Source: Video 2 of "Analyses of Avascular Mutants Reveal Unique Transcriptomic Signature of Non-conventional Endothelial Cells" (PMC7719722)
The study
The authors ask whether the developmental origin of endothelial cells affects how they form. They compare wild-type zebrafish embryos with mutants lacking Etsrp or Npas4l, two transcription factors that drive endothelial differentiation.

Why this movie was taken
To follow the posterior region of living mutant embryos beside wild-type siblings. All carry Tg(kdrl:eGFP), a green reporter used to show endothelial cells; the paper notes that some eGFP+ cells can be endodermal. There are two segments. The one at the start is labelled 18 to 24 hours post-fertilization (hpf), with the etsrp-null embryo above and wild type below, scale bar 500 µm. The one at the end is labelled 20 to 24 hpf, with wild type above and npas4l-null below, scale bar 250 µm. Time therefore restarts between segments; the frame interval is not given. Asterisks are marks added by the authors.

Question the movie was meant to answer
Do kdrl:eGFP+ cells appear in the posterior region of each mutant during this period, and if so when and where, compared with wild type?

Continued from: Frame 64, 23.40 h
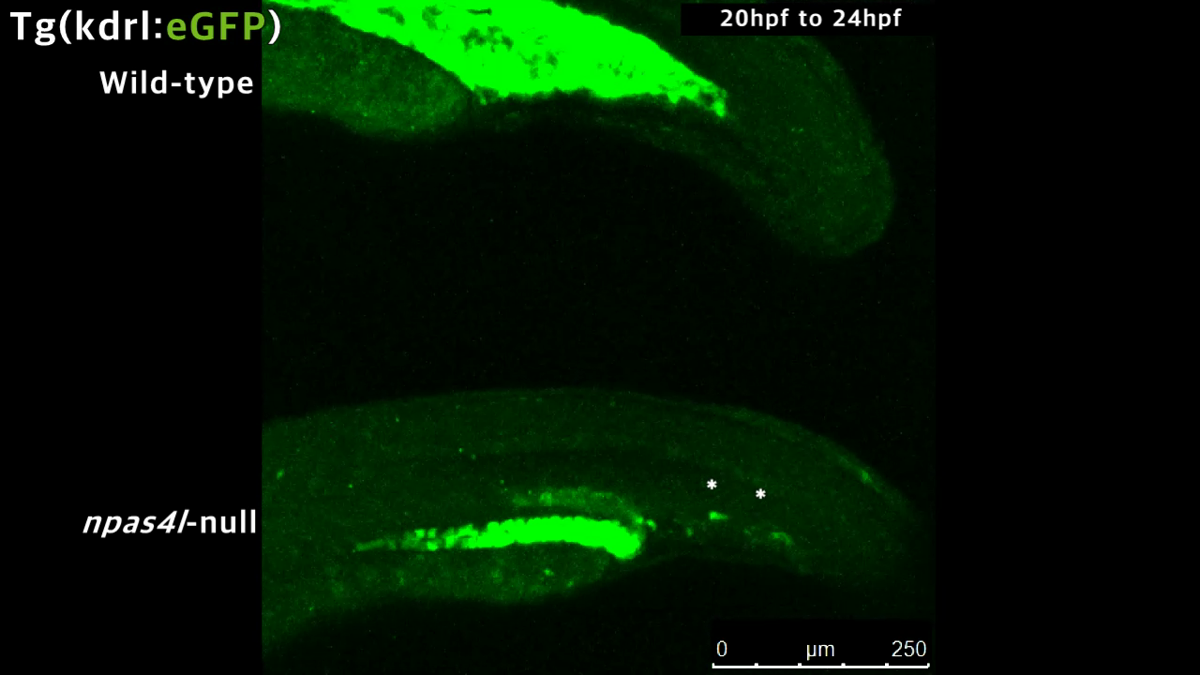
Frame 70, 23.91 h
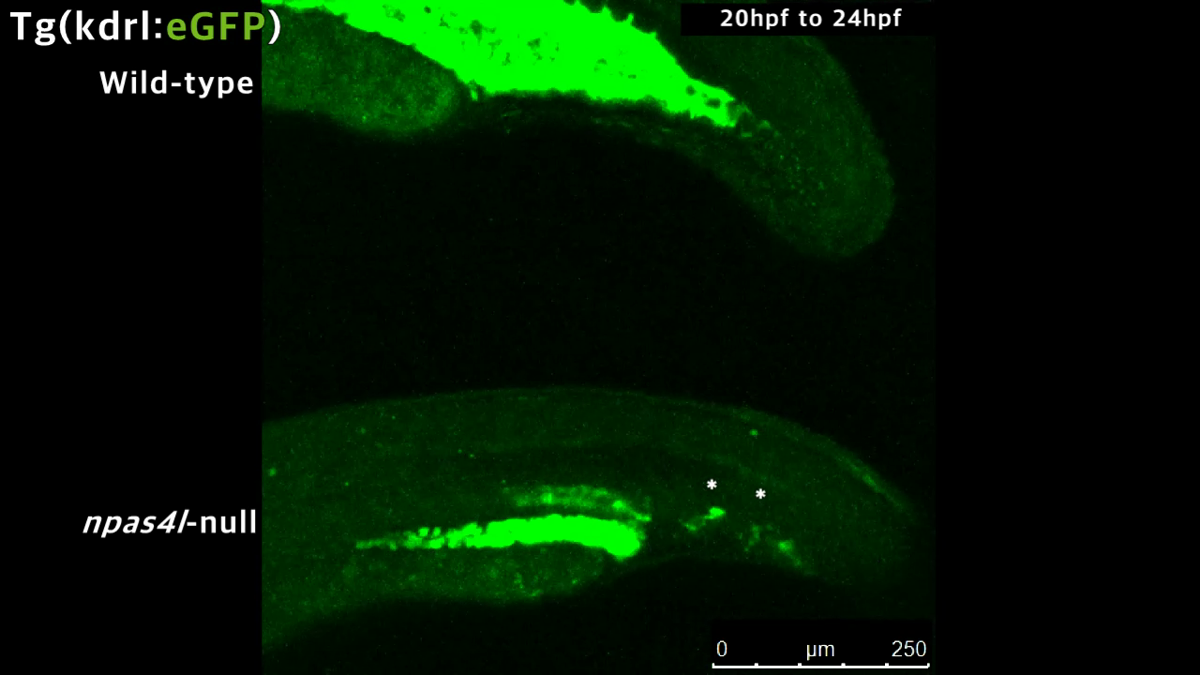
Cells in the npas4l-null tail are consolidating a small, late kdrl-expressing population, so the onset near the asterisks was not transient. The trunkward group brightens and, from about 23.66 h, joins a spot that had lain between it and the band, forming an oblique strip about 55 µm long. The tailward group stays patchy, but its spots sharpen and reach slightly further ventrally and tailward. A gap of roughly 30 µm still separates the strip from the anterior domain, and no cells visibly cross it, which favours local onset without excluding a few cells having left the band earlier. Contact or process extension probably links the cells, yet they form no vessel. The row dorsal to the presumed gut band nearly doubles in signal and becomes more continuous, though its identity remains open.

Wild-type cells extend the mesh only about 10-15 µm, but from about 23.7 h faint kdrl:eGFP+ cells appear some 30-50 µm beyond it and brighten, probably the next precursors differentiating. Small openings persist between cells near the mesh's tailward end, perhaps early plexus loops, while its dorsal edge develops short, spaced projections, possibly intersegmental sprouts. Without Npas4l, endothelial-like onset therefore persists but remains sparse and disconnected, much as without Etsrp.

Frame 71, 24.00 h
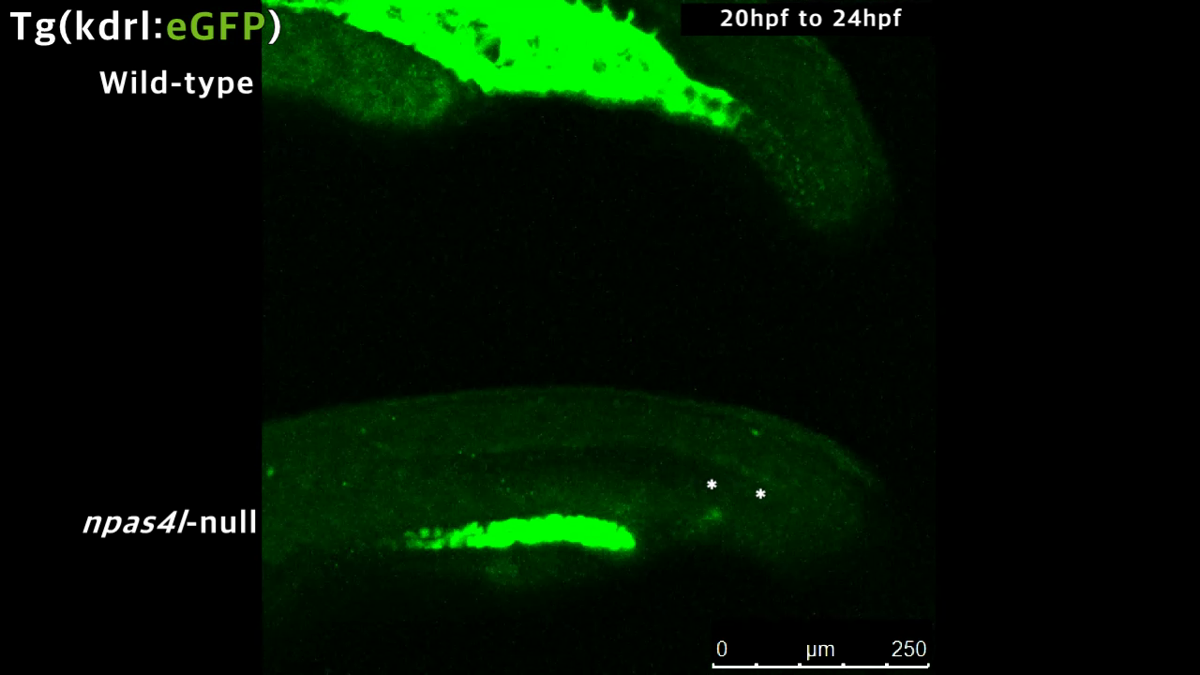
The npas4l-null cells have probably not switched off kdrl in this last step: eGFP typically persists for many hours, so it could not clear from several cell groups within minutes. The tailward group and the row dorsal to the presumed gut band vanish together, the trunkward group fades to a smudge, and the band shortens, while small spots in the dorsal trunk persist. This uneven loss suggests that some optical planes dropped out. The affected groups may therefore lie at a different depth from the band's core, although the band is also bright enough to survive some dimming.

The wild-type mesh now shows more dark openings between its cells, without visible retraction. It is therefore a perforated, plexus-like network, and part of the gap filling I described earlier was probably cells overlapping in depth. The faint cells ahead of it can no longer be assessed.

The reliable result remains 23.91 h: sparse, late tail cells express kdrl:eGFP without Npas4l, as without Etsrp, but form no vessel.

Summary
In wild type, trunk angioblasts form paired cords and tail precursors build a plexus, while the tail tip stays reporter-negative. From other work, Npas4l acts upstream of etsrp, whose product activates endothelial genes including kdrl. Labels come from frame number; spreading each segment over its stated span gives the approximate hpf used in parentheses.

At 18.00 h wild type has two cords and loose posterior clusters. The tail cells form a wedge by 20.31 h (21 hpf), when the first dorsal sprouts also leave the probable aorta; regular sprouts line it by 21.86 h (23 hpf), and the wedge is broadly bridged to the trunk by about 22.3 h. The etsrp-null embryo forms neither cords nor mesh. It keeps a thin row along the yolk extension that brightens throughout, and faint tail cells become convincing by 21.09 h (22 hpf).

In the second segment, the npas4l-null embryo has a strong band, probably gut endoderm. Separate tail groups are visible by 23.40 h (22 hpf) and persist at 23.91 h. Their fading at 24.00 h is probably loss of optical planes.

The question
Yes: kdrl:eGFP+ cells appear in the posterior of both mutants, late and sparsely. In the etsrp-null they lie beside the asterisk, about 90 µm beyond the row: barely detectable at 20.1-20.3 h (about 21 hpf) and clear by 21.09 h. A fixed bright point there from the start is probably debris and does not count. In the npas4l-null, the first group is distinct by about 22.9 h (near 21 hpf) and the second from about 23.1 h, roughly 65-95 and 135-170 µm beyond the band. Onset is thus similar in the two mutants, and both sites fall within the stretch that wild-type mesh already occupies.

The movie answers when and where clearly for these embryos, but approximately, because frame timing is not given. The authors call the marked cells endothelial; the movie alone settles neither that nor their origin, because the reporter can mark endoderm, only one embryo per mutant is shown, and no lineage is traced.

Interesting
1. Wild-type tail cells light up ahead of the mesh and later join it, in both segments (20.06-21.09 h and up to 23.40 h). This suggests local differentiation followed by assembly. Moderately sure; photoconverting the mesh and tailbud separately would show whether newly positive cells come from the mesh.

2. Mutant tail cells brighten and cluster, with angular outlines at 21.86 h, but build no vessel by the end. This is probably delay rather than a complete block: the paper's companion movie shows an npas4l-null embryo with short intersegmental vessels at 40-44 hpf, and other work finds that vessel formation in etsrp (etv2) mutants partly recovers at 24-72 hpf unless Fli1b is also lost (PMC12010910). Moderate confidence for delay; low for Fli1b acting in these particular cells. Following the same cells beyond 24 hpf with a second endothelial marker, in mutants with and without Fli1b, would test both.

3. The npas4l-null has a row dorsal to its presumed gut band that brightens several-fold between 22.80 and 23.91 h, which could be stalled vascular precursors or more endoderm. Identity is uncertain; co-staining for endodermal and endothelial proteins in optical sections, or endoderm depletion by sox32 knockdown, would distinguish them.

